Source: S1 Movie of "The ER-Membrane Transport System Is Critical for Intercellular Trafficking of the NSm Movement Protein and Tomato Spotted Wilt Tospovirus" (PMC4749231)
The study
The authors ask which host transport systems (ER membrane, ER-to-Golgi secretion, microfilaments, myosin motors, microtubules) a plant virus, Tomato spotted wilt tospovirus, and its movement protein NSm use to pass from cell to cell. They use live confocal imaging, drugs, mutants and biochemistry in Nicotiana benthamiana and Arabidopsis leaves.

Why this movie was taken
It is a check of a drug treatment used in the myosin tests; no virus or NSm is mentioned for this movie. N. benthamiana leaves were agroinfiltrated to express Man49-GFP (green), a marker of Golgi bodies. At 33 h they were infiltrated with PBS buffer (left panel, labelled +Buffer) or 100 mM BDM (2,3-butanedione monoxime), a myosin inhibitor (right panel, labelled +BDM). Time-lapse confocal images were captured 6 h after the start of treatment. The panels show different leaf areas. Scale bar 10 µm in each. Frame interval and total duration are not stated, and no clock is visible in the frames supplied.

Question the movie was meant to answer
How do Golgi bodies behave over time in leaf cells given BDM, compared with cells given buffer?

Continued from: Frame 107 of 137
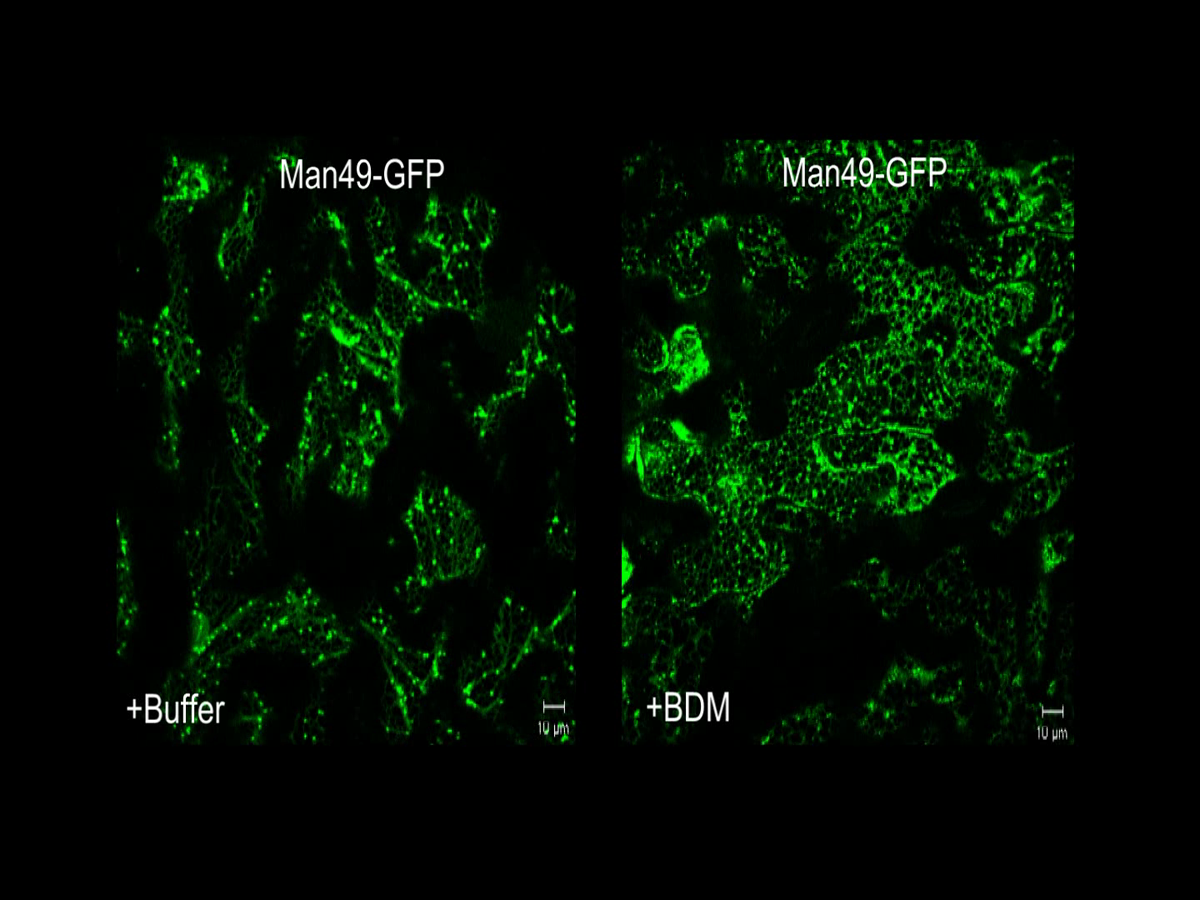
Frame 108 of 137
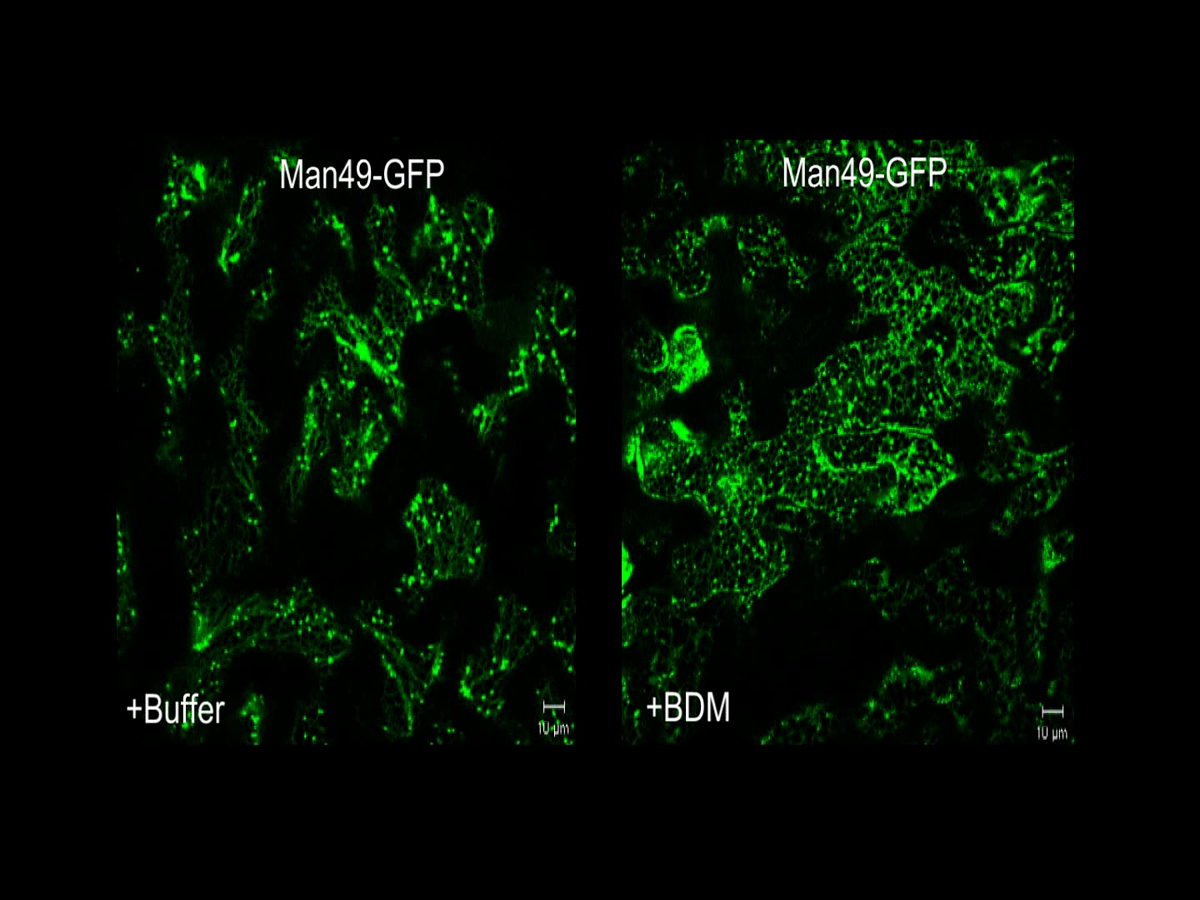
The buffer cells have not shifted their loads at this step: the image at frame 108 is the one already shown at frames 78 and 79. The spindle around the middle of the central strand, the emptied edge strand of the adjoining cell and the Golgi bodies at one margin of the rounded cell region all belong to that earlier moment, before the load split. The clump has not travelled toward the cell margin, and the graded series that ended at frame 107 is interrupted, not reversed.

The BDM panel does move on to a new image. Its cells keep the small ER polygons, about nine in ten puncta and the paired strands beside the membrane-rich region from frame 104, a few captured images earlier. Golgi and ER therefore still appear stalled, as they would without myosin pull, although there is no fresh buffer image beside this one and wider loss of cell activity would look the same.

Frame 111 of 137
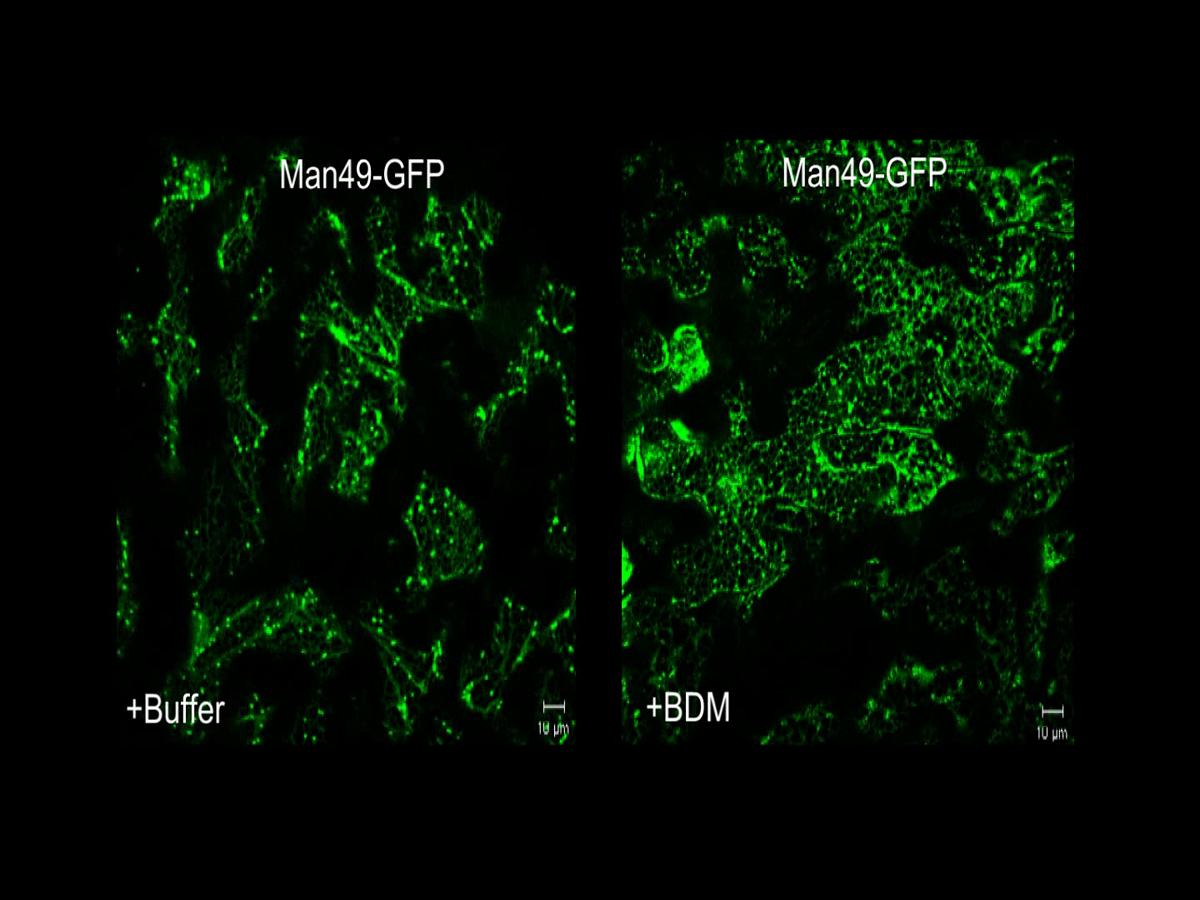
In the buffer cells, the series left at frame 107 resumes, with actomyosin flow drawing ER membrane toward the far end of the central strand. By frame 111, about two captured images on, the clump has lengthened into a taper whose densest part lies a few micrometres farther from the cell margin, and thin, straight threads run from it back toward that margin. The adjoining cell's edge strand has grown thicker, Golgi bodies line up again along one side of the cell below, and membrane streaks into the tail of the far-left cell. Bundled actin, exposed where the cargo has thinned, would explain threads that stay on the old line.

The change from frame 110 is only the return from a repeated image, so it gives no speed.

The BDM cells look unchanged, but their image repeats that of frames 89 and 90. This step therefore cannot add to the case for arrest.

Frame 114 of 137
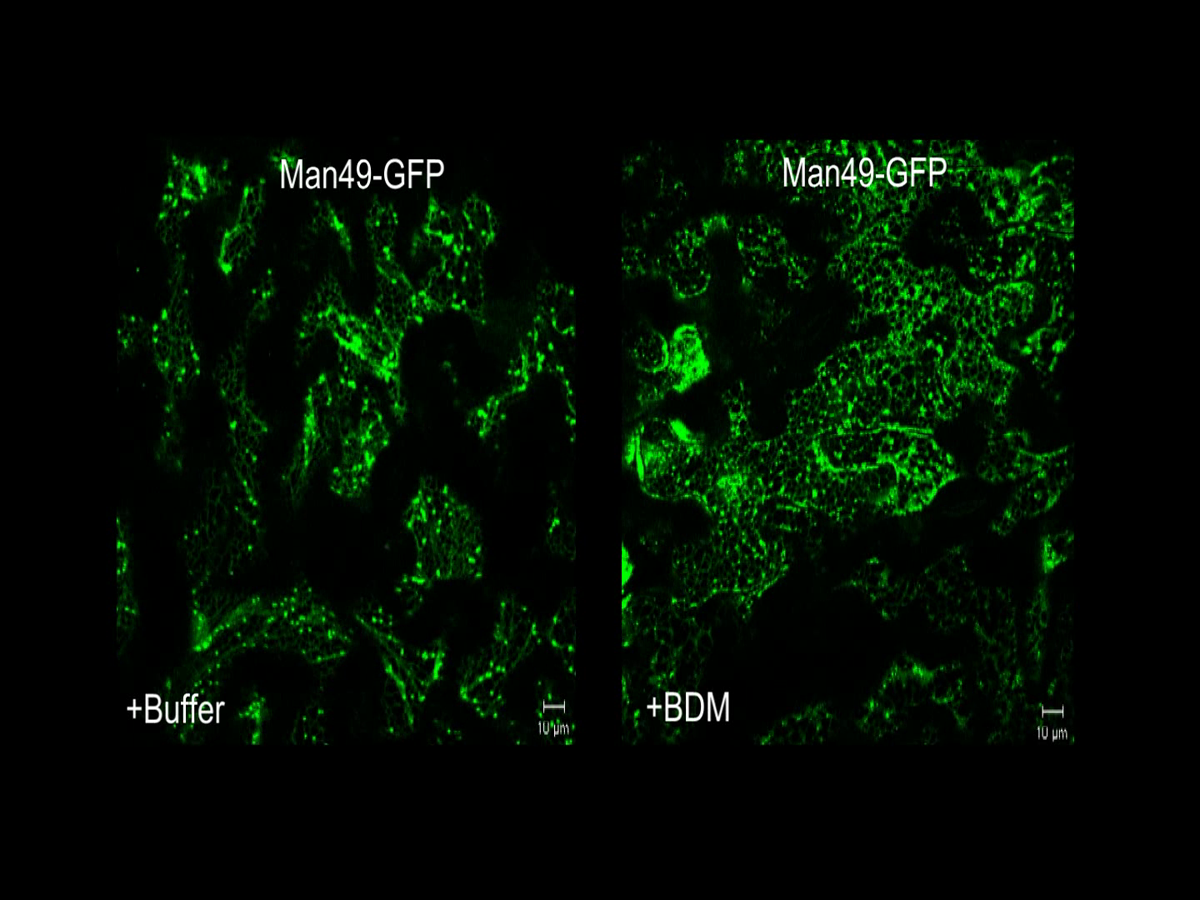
The buffer cells show an earlier stage of the central load splitting, not a new packing of membrane. This image has not appeared before, but Golgi bodies and ER in every cell lie midway between their layouts at frames 83 and 89, so it most likely belongs between them. The loop on the central strand is closing into a mid-strand clump while a separate patch forms near the marginal end, and in the cell just below, membrane gathers into a streak along one side on its way to becoming the long straight strand of frame 89. These intermediate forms show that one load divided and one strand was drawn out gradually, as expected if flow along bundled actin moves the membrane. The clump seen at frame 111 has not returned toward the margin.

The BDM panel shows a new image here. Its cells keep nearly all their polygons and puncta, with only slight local differences, so Golgi and ER still appear stalled.

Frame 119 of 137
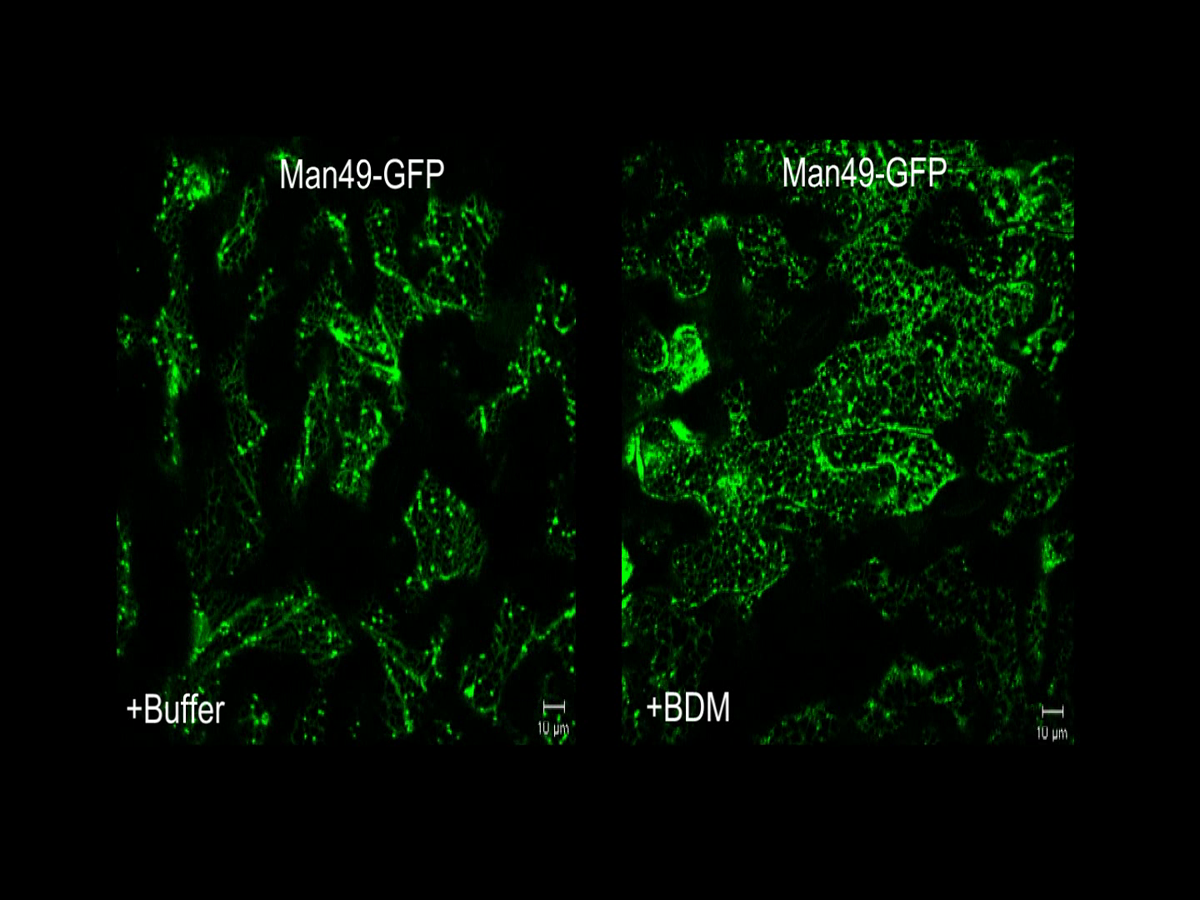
In the buffer cells, ER membrane begins to gather again at the marginal end of the central strand. The image at frames 116 to 118 repeats that of 94 to 96, so its dense load is not new. Frame 119 is new and follows on from frame 111: the clump at the far end has slimmed, a fresh patch sits at the marginal end, and thin, straight threads run between them, as if several actin bundles were exposed where the cargo has thinned. Over the same span the cell below draws ER into a strand along one side, and Golgi bodies and membrane begin to pile up in the cell at the far left. Actomyosin flow is probably sharing membrane among separate tracks, some filling while others empty.

The repeated images hide the true speed, but from frame 111 to 119 more than half of the Golgi bodies leave their places.

The BDM panel gives new images at both steps, and its cells keep their polygons, puncta and paired strands, consistent with Golgi and ER still stalled together.

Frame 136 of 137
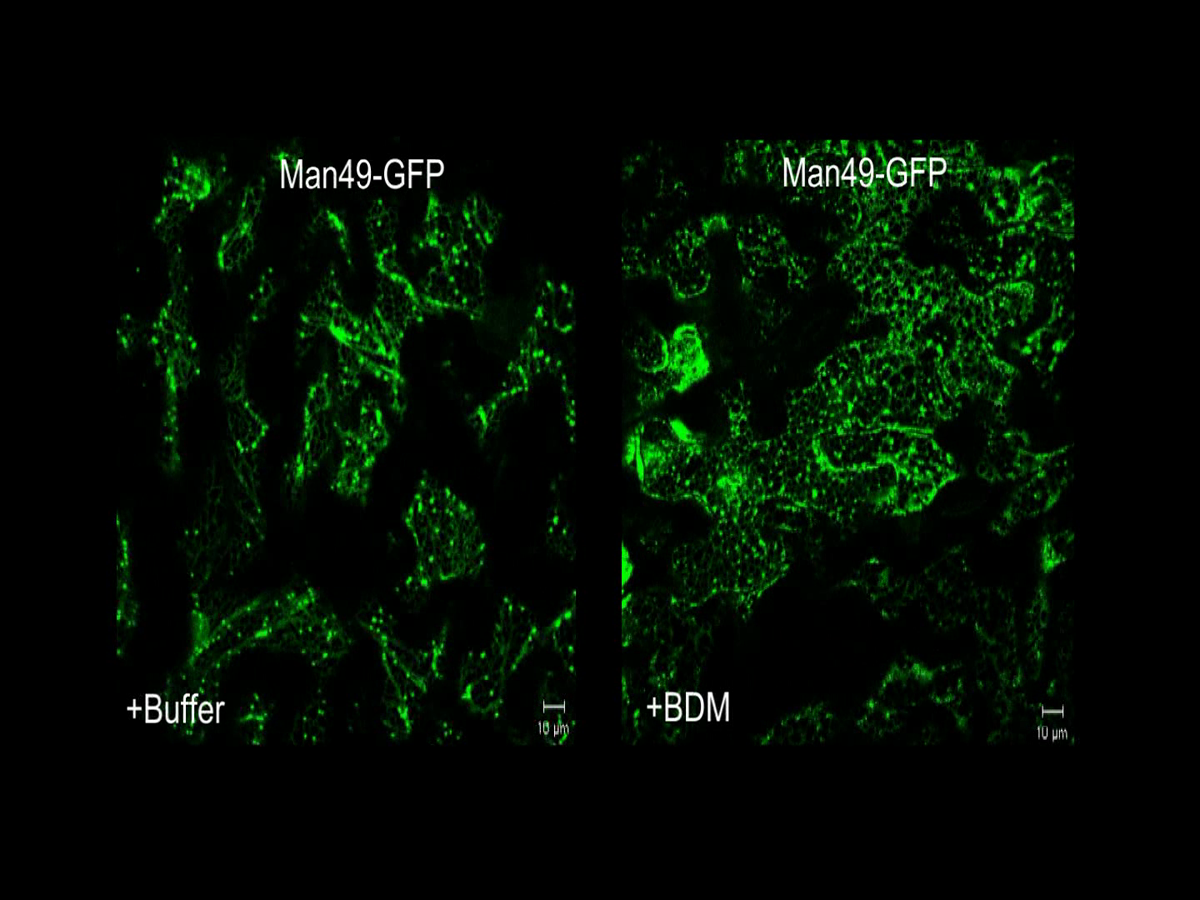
In the buffer cells, actomyosin flow is probably gathering ER membrane and Golgi bodies into local loads. The image at frames 122 to 124 repeats that of 97 to 99. From frame 125 to 132 new images continue from frame 119: the patch near the marginal end of the central strand becomes a dense load, two strands lined with Golgi bodies fork from one end of the long lower cell, and the pile in the far-left cell grows.

The thinner load, looser fork and smaller pile at frames 133 to 136 do not show these loads dispersing. Frames 133 to 135 repeat 111 to 113, and the image at frame 136, though not shown before, most closely fits between frames 111 and 119, before the gathering. The straight threads there were bared before the new load formed and fit actin bundles that outlast their cargo.

The BDM cells keep their polygons, puncta and paired strands to the end. From frame 7 to 132 about 74% of their puncta stay within 1 µm, against 15% in buffer. Golgi bodies and ER therefore move in buffer and are nearly arrested in BDM, as expected if myosin is blocked, though toxicity or energy loss could also stop them.

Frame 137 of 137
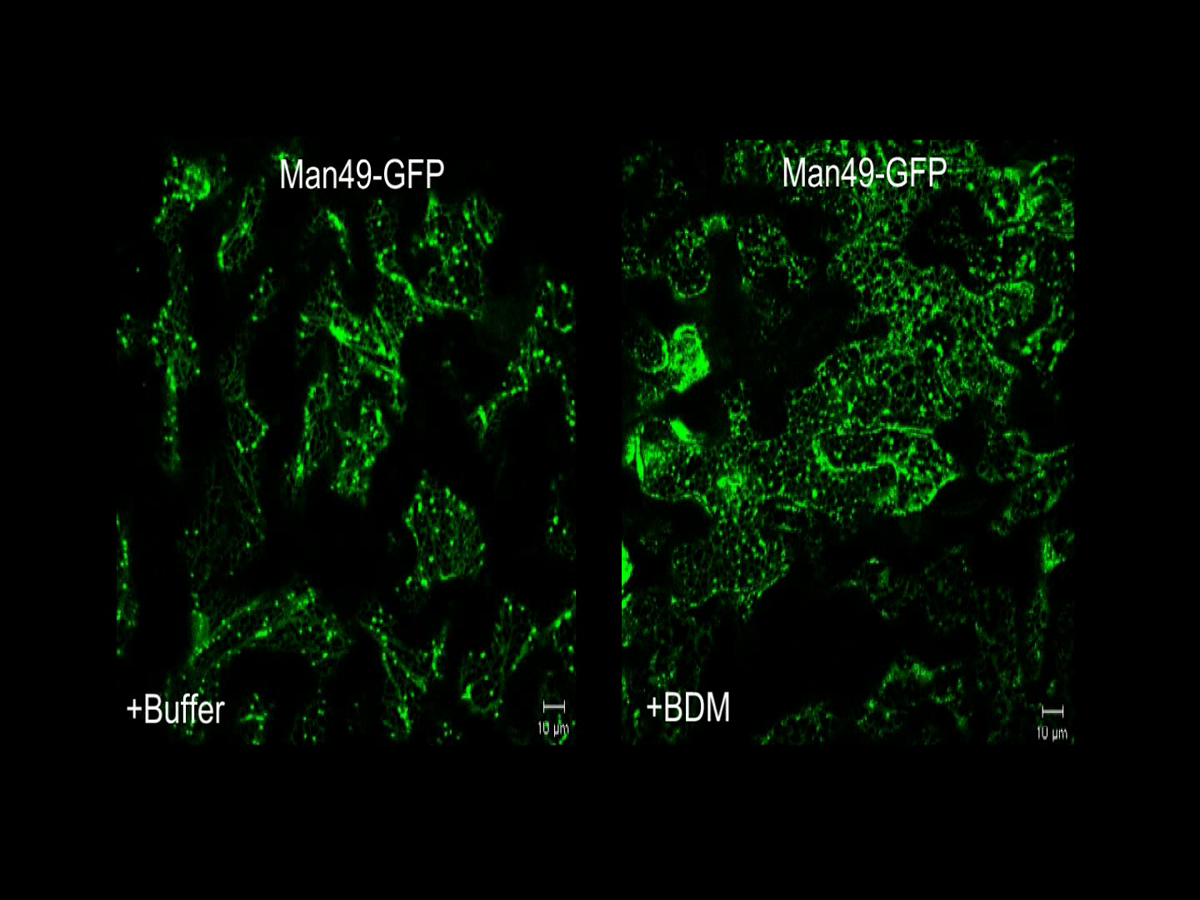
Neither set of cells visibly rearranged its Golgi bodies or ER over this last step. In the buffer cells, the parallel threads on the central strand, the mesh and the scattered Golgi bodies keep their frame 136 arrangement, so the same captured image is probably being held; this is no sign that streaming has stopped.

In the BDM cells, the small ER polygons, the puncta at or near their junctions and the paired strands beside the membrane-rich region also stay in place, with differences no larger than slight changes in sharpness. With the buffer cells equally still, this step says nothing about the drug. The movie's answer rests on the longer spans, where Golgi bodies and ER changed layout in buffer but hardly at all in BDM. That fits lost myosin pull, but does not show that myosin is BDM's only target.

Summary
These are probably epidermal pavement cells, in which Golgi bodies ride with a thin cortical ER network. Man49-GFP marks both. In other plant-cell work, class XI myosins moving along actin drive Golgi travel, streaming and ER remodelling [PMC4591342, PMC4033215]. The movie begins about 6 h after treatment. No clock is visible, so times are frame numbers.

In buffer, Golgi bodies shift about 1 µm per captured image and ER is steadily redrawn. On the central strand, membrane gathers at the marginal end by frame 43, is drawn back to mid-strand between 55 and 78, splits in two by 89, and collects at the opposite end by 111, leaving straight threads. A new load then forms at the marginal end between 119 and 130, while membrane piles up in the far-left cell. Strand lines outlast their loads, suggesting actin bundles. Each captured image is held for two or three frames. Some buffer images are repeats (53–54, 75–77, 86–88, 108–110, 116–118, 122–124, 133–135) and some are out of order (80–82, 114–115, 136–137). Set aside or put back by resemblance, they leave one gradual series, with no cycling, and the last layout shown is not the latest.

In BDM, most ER polygons, puncta and paired strands keep their places from frame 6 to 137, with slight local change. A few BDM images also repeat (33–35, 75–77, 105–107, 111–113), but the rest are new. ER and Golgi are nearly arrested together.

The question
Golgi bodies in buffer cells keep changing position, individually and with reshaped ER, whereas puncta in BDM cells mostly stay in place over a connected, nearly fixed network. From frame 7 to 24 about 39% of buffer puncta still have one within 1 µm, against 87% in BDM; from 7 to 132 it is 15% against 74%, where chance matching gives under 10%. Frames 6 to 52, 55 to 74 and 89 to 104 show this best. Held and repeated steps such as 80 to 81, 74 to 75 and 136 to 137 say nothing about the drug.

The movie answers clearly that Golgi movement is strongly reduced, but only partly overall: it gives no speeds, shows one area per treatment, and assumes equal capture intervals. It cannot show that myosin is the target rather than toxicity or energy loss; in isolated heart muscle cells BDM also inhibits mitochondrial respiration [PMC4760411].

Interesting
1. ER in BDM cells forms denser mesh with small, rounded polygons. Blocked myosin pull might leave tubules unstretched or unbundled. I am moderately sure of the difference, but not of its cause, since the areas differ. Imaging the same cells with a luminal ER marker before and after BDM, and with dominant-negative myosin XI tails, would test it.

2. Buffer strands keep their lines while membrane loads move along them, divide and re-form, suggesting lasting actin tracks. I am fairly sure of the persistence and of the order, which rests on how closely images resemble one another, and less sure of actin. Co-imaging Lifeact with Man49-GFP and adding latrunculin B would test it.

3. A membrane-rich patch where the lobes of one BDM cell meet is present from frame 6 and brightens slowly, by about a fifth by frame 119, without moving; the BDM panel as a whole brightens by only about 7%. This could be continued marker synthesis, myosin-independent ER remodelling or a slow focus change; I am unsure which. Z-stacks at known intervals, with BDM dose, washout and ATP measurements, would help separate these and reveal toxicity.

